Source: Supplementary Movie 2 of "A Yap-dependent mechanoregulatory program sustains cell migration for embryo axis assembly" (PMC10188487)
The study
The authors mutate the two medaka yap genes, yap1 and yap1b, which encode transcriptional regulators that respond to mechanical cues, and examine how embryos gastrulate and form the body axis without them.

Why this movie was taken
It is part of the live-imaging analysis of cell movement during gastrulation. Three living medaka embryos are stacked as labelled panels: WT (top), yap1-/- single mutant (middle) and yap1-/-;yap1b-/- double mutant (bottom). All were injected at the one-cell stage with Histone2B-GFP mRNA, so nuclei are green. Coloured marks and lines are manual tracks of representative cells; each colour only tells one cell from another. Embryos were in heptanol to block rhythmic contractions. Each frame is a maximum projection of two confocal sections 10 µm apart, taken every 4 min. The printed clock (apparently hours:minutes) runs from 00:00 to 08:16. Scale bar 100 µm.

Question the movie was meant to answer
What paths do cells follow during gastrulation in each genotype, and do the paths differ between genotypes?

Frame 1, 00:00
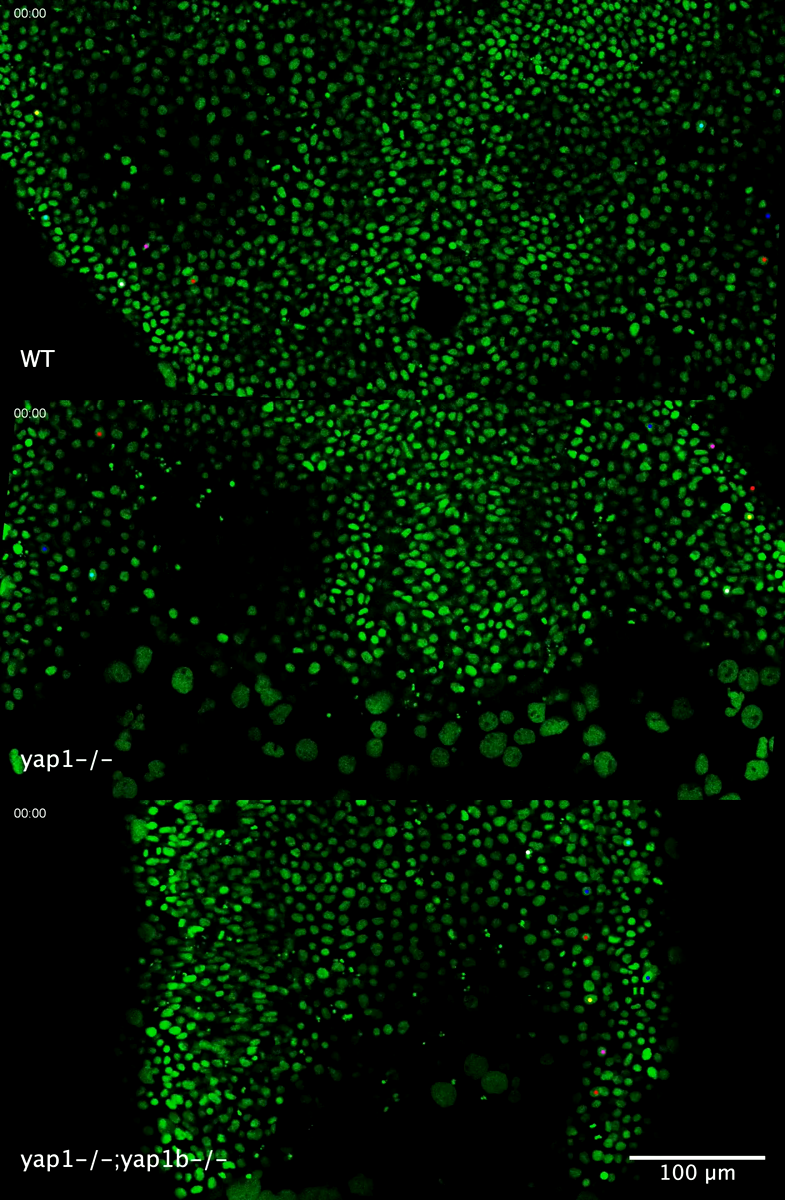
A medaka gastrula lays down its body axis by moving cells. As the blastoderm spreads over the yolk (epiboly), lateral cells normally migrate toward the dorsal midline (convergence), and intercalation there lengthens the axis (extension). Yap proteins are transcriptional regulators that respond to mechanical cues, so removing yap1, then both paralogues, tests whether this migration needs them. Histone2B-GFP marks every nucleus, allowing individual cells to be followed, while heptanol suppresses the rhythmic contractions that would otherwise jolt the embryo.

At time zero the wild type already has a broad, densely packed region flanked by sparser tissue, probably the forming axis and its lateral territories. The yap1 mutant also has a dense central column, where many nuclei are elongated across its length, consistent with crowding or mediolateral alignment. Beyond its cells lie much larger, speckled nuclei, some clustered, most likely those of the yolk syncytial layer. In the double mutant, two cell-rich bands border a region that thins out to almost no small nuclei, so cells have not filled the space between them in this optical slice. Most marked cells start on the flanks, where convergence should be easiest to see. One frame cannot separate failed migration from differences in stage, orientation or focal depth.

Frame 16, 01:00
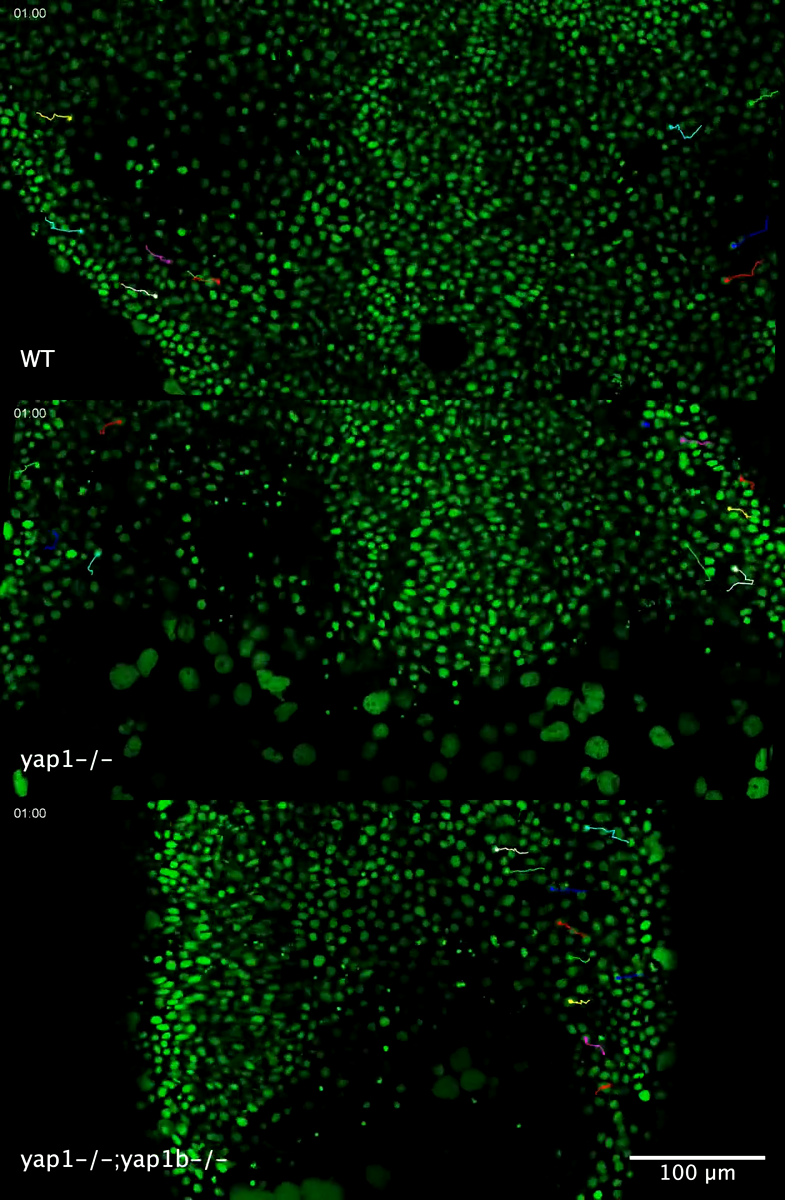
Wild-type lateral cells are converging: marked cells on both flanks have moved toward the dense central tissue, by roughly 20 to 35 µm in an hour, on mostly direct paths. The axis lengthens at the same time. A nucleus-free cavity in the central tissue and the nuclei around it travel about 25 to 30 µm along the axis, while axial nuclei at the opposite end of the field hardly move, so this is stretching and not drift.

In the yap1 mutant, several flank cells also move inward, but net progress is shorter and more uneven. One cell has barely advanced, another moved outward before doubling back, and some head largely along the axis. Their column shows little of the wild-type stretching.

Double-mutant cells are clearly motile. Many of those marked on the one tracked flank travel inward by 20 to 30 µm, near wild-type speed, while cells beside the sparse region advance less. Nuclei in the middle of the sheet slide the same way by only about 10 to 20 µm, and the opposite band moves 5 to 10 µm inward, so the tissue really narrows, although part of the tracked movement is a shared slide. The large, probably yolk syncytial nuclei shift only about 7 µm. Whether these cells reach and join a midline remains open, and the gap is still largely unfilled.

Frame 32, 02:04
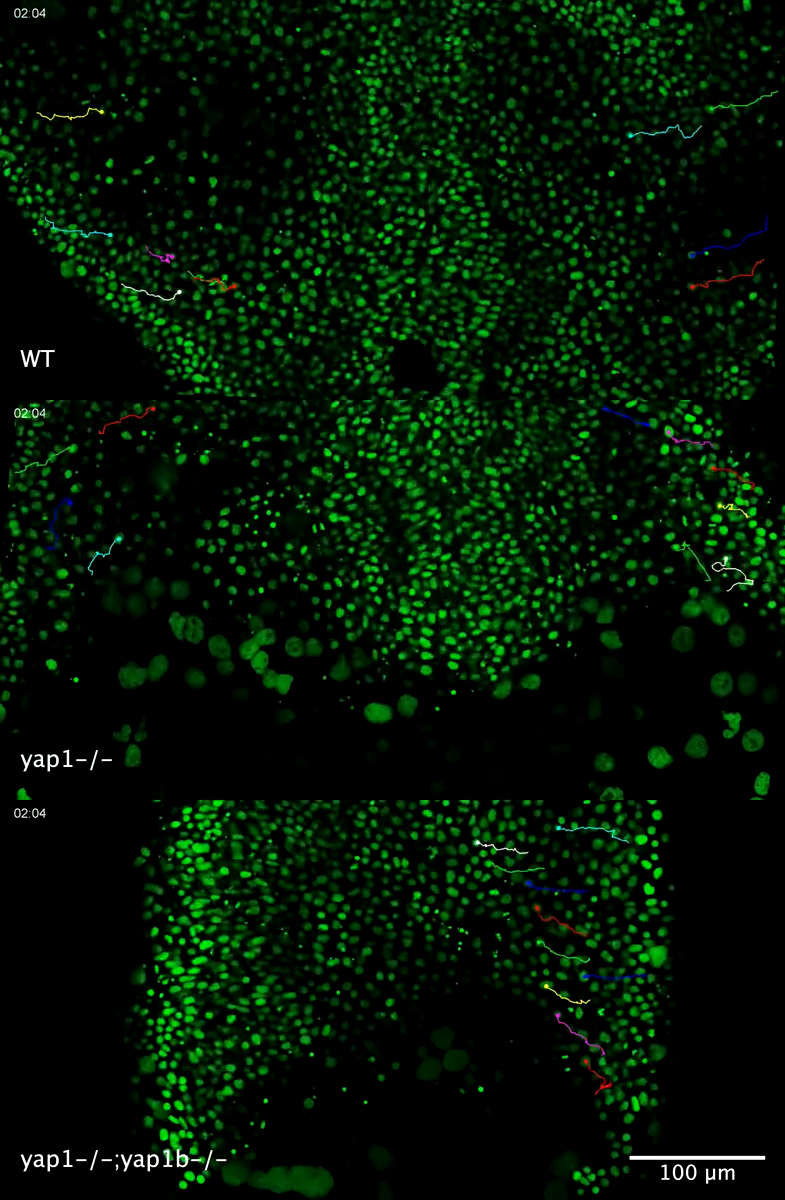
Wild-type lateral cells keep converging from both sides. Most marked cells gain 13 to 31 µm along inward paths, though one beside the flank has nearly stalled. The dense axial column looks narrower, as expected if incoming cells intercalate, but intercalation itself is not resolved.

In the yap1 mutant, progress depends on position. The leading cells advance about 25 to 33 µm inward, while those near the lower flank loop or stall, so motility persists but direction is poorly sustained there. Small nuclei now occupy part of the gap beside the central column, through inward migration or entry into focus.

Double-mutant cells still move inward, and those beside the sparse region now keep pace, running obliquely along its border. The gap shrinks, yet the densest tissue remains lateral and no compact midline column appears. The central yolk nuclei, earlier nearly still, have shifted about 15 µm the same way while the outer edge held, so cells and yolk layer may partly share this movement.

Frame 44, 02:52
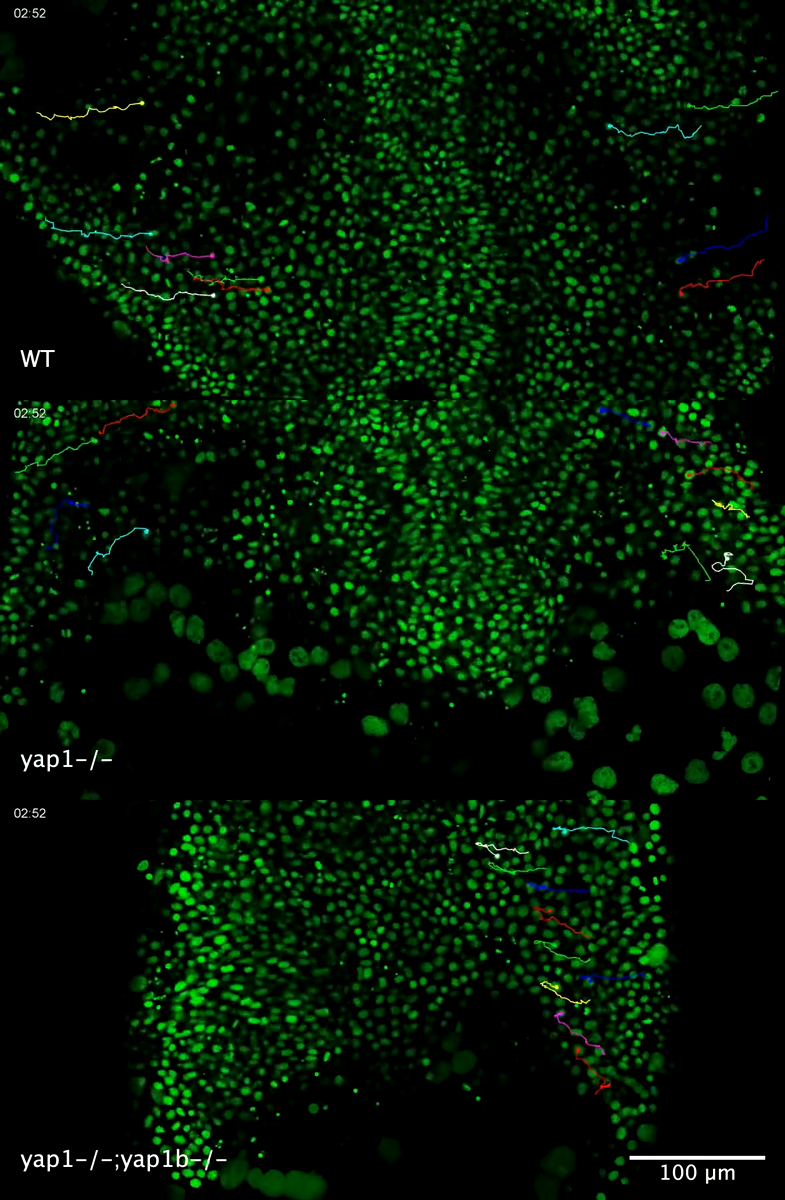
Wild-type convergence continues but is now lopsided. Cells on the flank beside the outer edge move about 25 to 30 µm inward, including the one that had nearly stalled, while those opposite gain only 8 to 16 µm. A simple sideways drift does not explain this, because the central cavity shifts mainly along the axis, by about 20 µm, consistent with continuing extension.

The yap1 mutant still converges, more slowly: one flank gains about 13 to 20 µm, whereas on the other some cells gain 16 µm or more and several stall. Its column narrows toward its free end while the nearby large yolk nuclei barely move, so the cells themselves are probably rearranging.

In the double mutant, the sheet swings toward the tracked flank. Nuclei in its middle and on the untracked side travel about 15 to 30 µm that way, which is inward for the untracked half, and the movement fades to almost nothing at the tracked edge. Tracked cells lie in its path: net inward progress has stopped, and several are carried back by 5 to 15 µm. The central yolk nuclei shift the same way by about 7 to 9 µm. The tracked cells' reversal is therefore probably collective displacement, pushed or pulled from the opposite side, and not individual cells losing direction. The sheet is compressed, but no compact midline forms.

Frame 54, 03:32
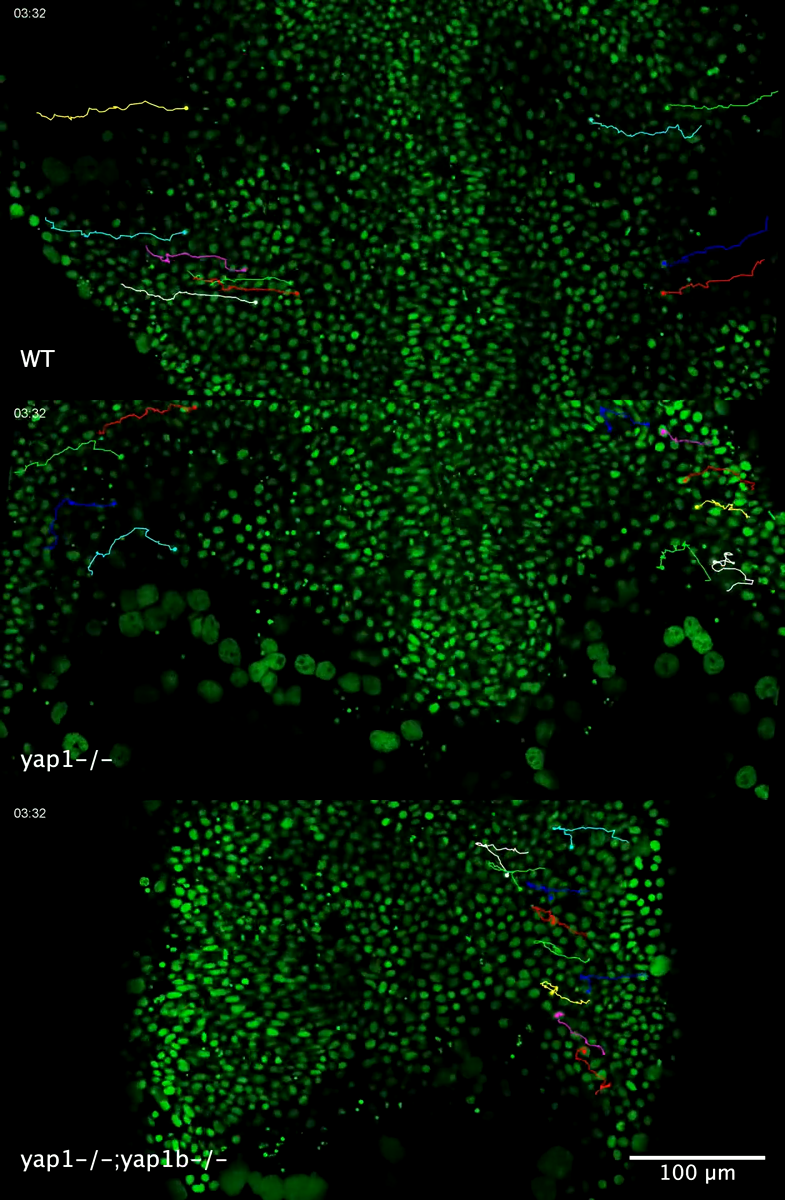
Wild-type convergence persists and remains lopsided: cells on the flank beside the outer edge gain about 22 to 33 µm inward along nearly straight paths, against 12 to 17 µm opposite. That edge moves inward too, so some of the difference may come from bulk tissue movement. The central cavity has left the field along the axis, in keeping with continued extension.

The yap1 mutant extends its column: the rounded tip advances about 20 µm, displacing or passing over yolk nuclei just ahead. One flank sustains 16 to 21 µm of inward movement, though nearby yolk nuclei shift roughly 9 µm the same way. On the other, one cell gains about 16 µm while most stall or turn along the axis, so the defect there is probably in directional persistence.

In the double mutant, the sheet keeps swinging toward the tracked flank, more slowly. Nuclei in its middle, away from the gap, still travel about 10 to 15 µm that way and about 10 µm along the axis. Tracked cells far from the gap are carried with them, outward and along the axis, by about 12 to 28 µm, whereas those bordering the gap stall. Cells spread further into the gap as a broad sheet, without condensing into a midline.

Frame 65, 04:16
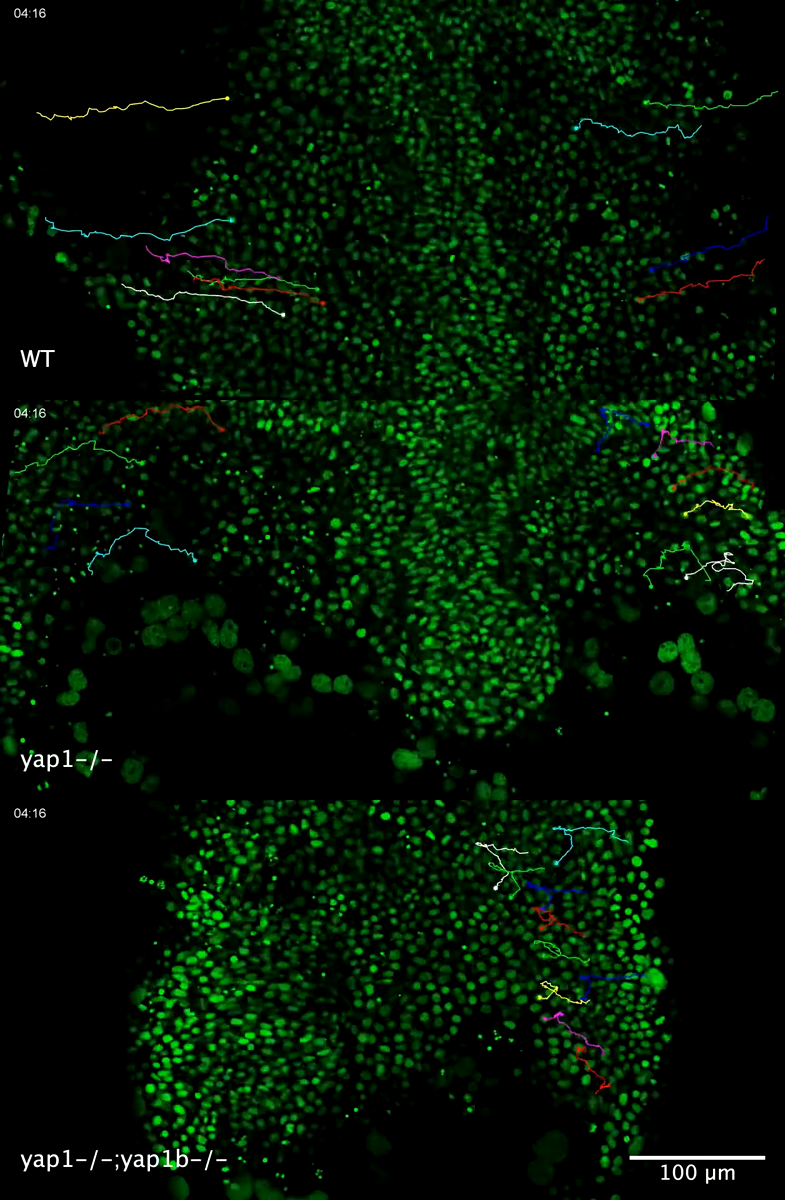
Wild-type convergence continues as a graded movement. On the faster flank, marked cells farthest from the midline gain about 30 to 36 µm, while those nearer gain only about 19 to 20 µm. The trailing cells are therefore catching up, so the tissue is narrowing and not just drifting sideways. Opposite, gains are 9 to 19 µm.

In the yap1 mutant, one flank moves 11 to 20 µm inward. On the other, most cells gain 12 µm or less and two turn mainly along the axis, but the looping cell now travels about 22 µm inward, so its stall was not permanent. The column's tip advances about 20 µm, yet yolk nuclei beside and ahead shift about 12 to 17 µm along the axis, so much of this advance may be shared displacement.

In the double mutant, the outward slide ends. Several cells regain about 7 to 11 µm inward, others barely move, and the gap's edges creep in. Motility remains, but it produces little net convergence, and no compact midline has formed.

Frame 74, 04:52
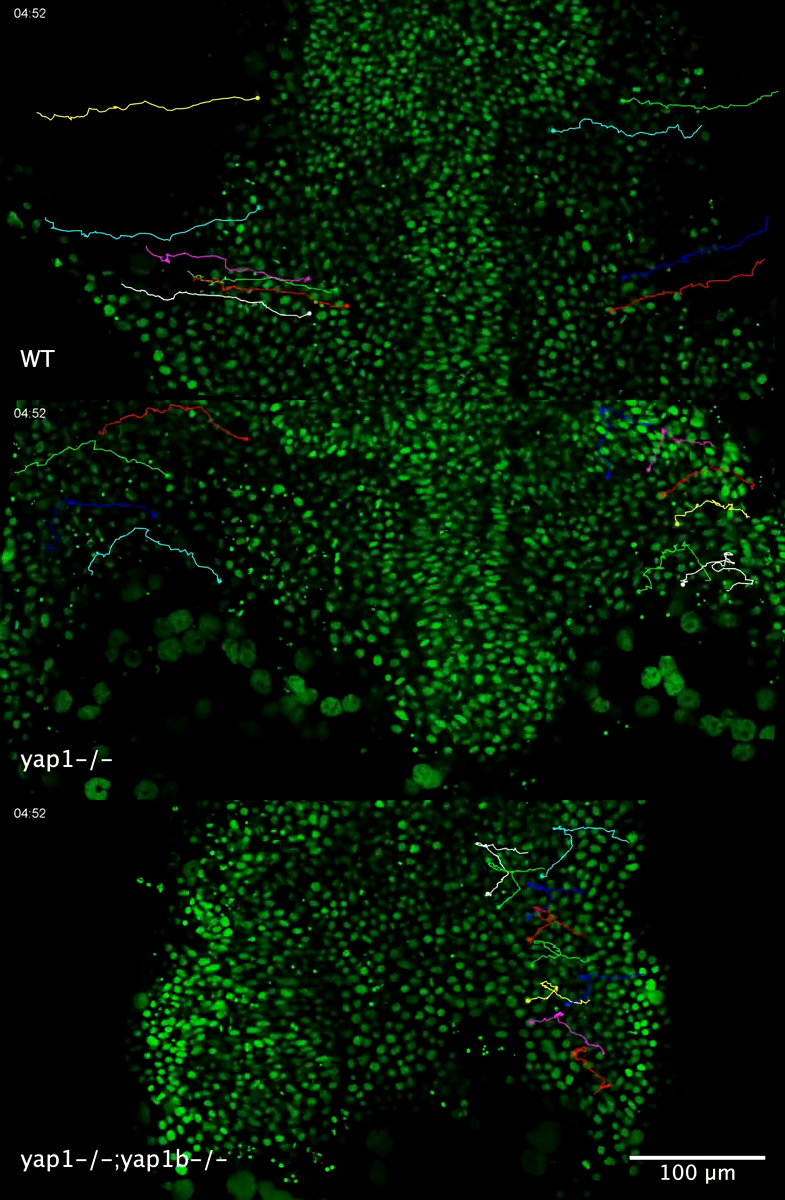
Wild-type convergence has become nearly symmetrical: marked cells on both flanks gain about 18 to 22 µm, except one nearer the midline at about 13 µm. The earlier imbalance was therefore temporary, perhaps partly tissue drift. A second change begins at the head end of the field. Closely packed nuclei appear beside the narrow axial column where nuclei had been sparser, making a broad dense block over 200 µm wide. They gain signal in place instead of streaming in, so a deeper or shallower tissue is probably thickening into the optical slice, perhaps the neural plate. Farther tailward the narrow column is still visible, set off by thinner tissue.

The yap1 mutant converges on one side only. Cells on the steady flank gain 16 to 20 µm inward, but those opposite gain 8 µm or less, and one slides about 20 µm along the axis and slightly outward. Yolk nuclei near this stalled flank move roughly 13 µm inward, so shared drift cannot explain the stall. The column tip advances about 14 µm, but the yolk nucleus ahead moves similarly, so this is not clear evidence of extension.

Double-mutant cells resume slow inward movement, about 4 to 12 µm. On the tracked side, the sheet's edge draws in by about 20 µm at the end away from the gap, so that side is moving collectively, and the midline remains a broad sheet.

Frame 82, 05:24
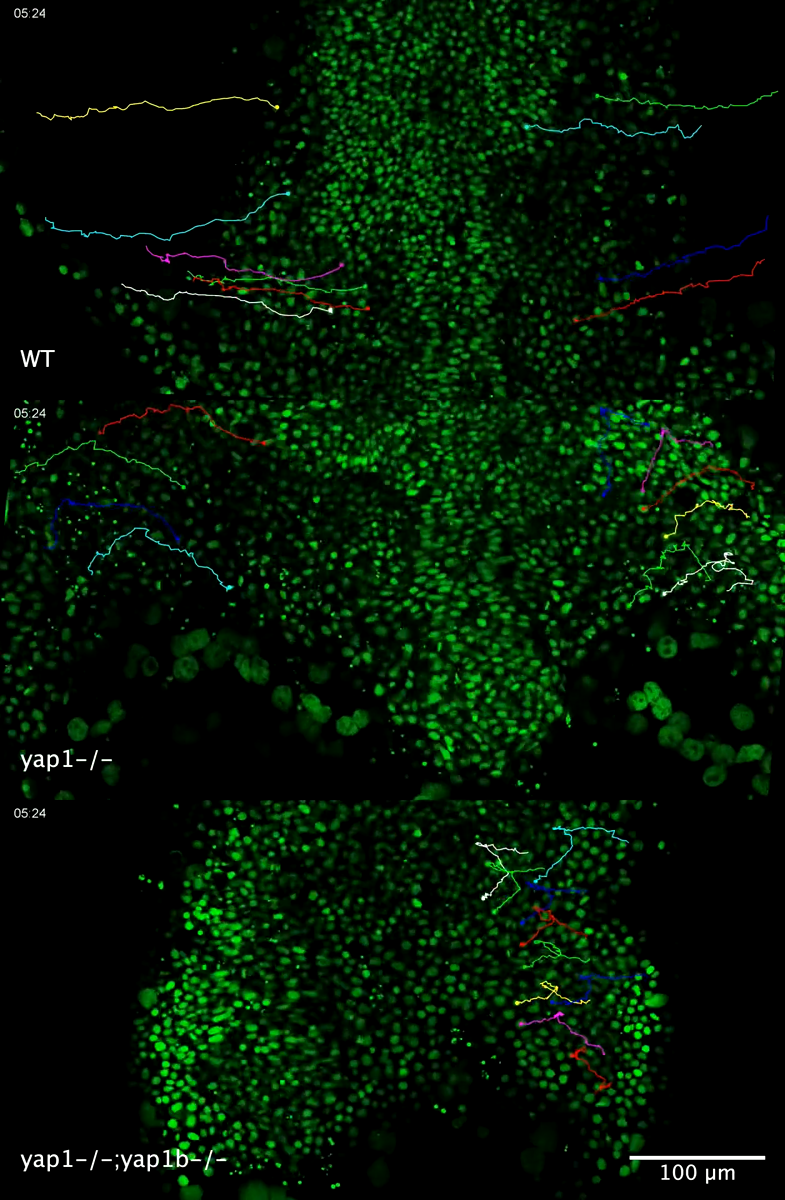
Wild-type convergence stays strong and symmetrical. Marked cells on both flanks gain about 14 to 26 µm in 32 minutes. The broad dense tissue that appeared at the head end now reaches tailward and replaces the narrow column in the slice, while its head end narrows by roughly 30 µm as the margins draw in from both sides. Drift cannot produce that opposed movement, so cells are probably packing closer and intercalating.

In the yap1 mutant, the stalled flank partly recovers. Several of its cells now gain about 14 to 16 µm inward, another about 8 µm, and two still move mainly along the axis. Nearby yolk nuclei shift about 9 µm inward and 20 µm along the axis, so much of the axial motion, including the column tip's advance of about 15 µm, may be shared displacement. The steadier flank continues at 7 to 17 µm.

Double-mutant cells creep inward, mostly 3 to 8 µm and at most about 11 µm, and the untracked band creeps in by about 6 µm to meet them. The outermost scattered nuclei hold their place, but at the end away from the gap the tracked edge of the sheet pulls back by about 25 µm. That is more than the tracked cells move, so some edge cells probably also leave the focal plane. The sheet is narrowing there, yet it stays broad.

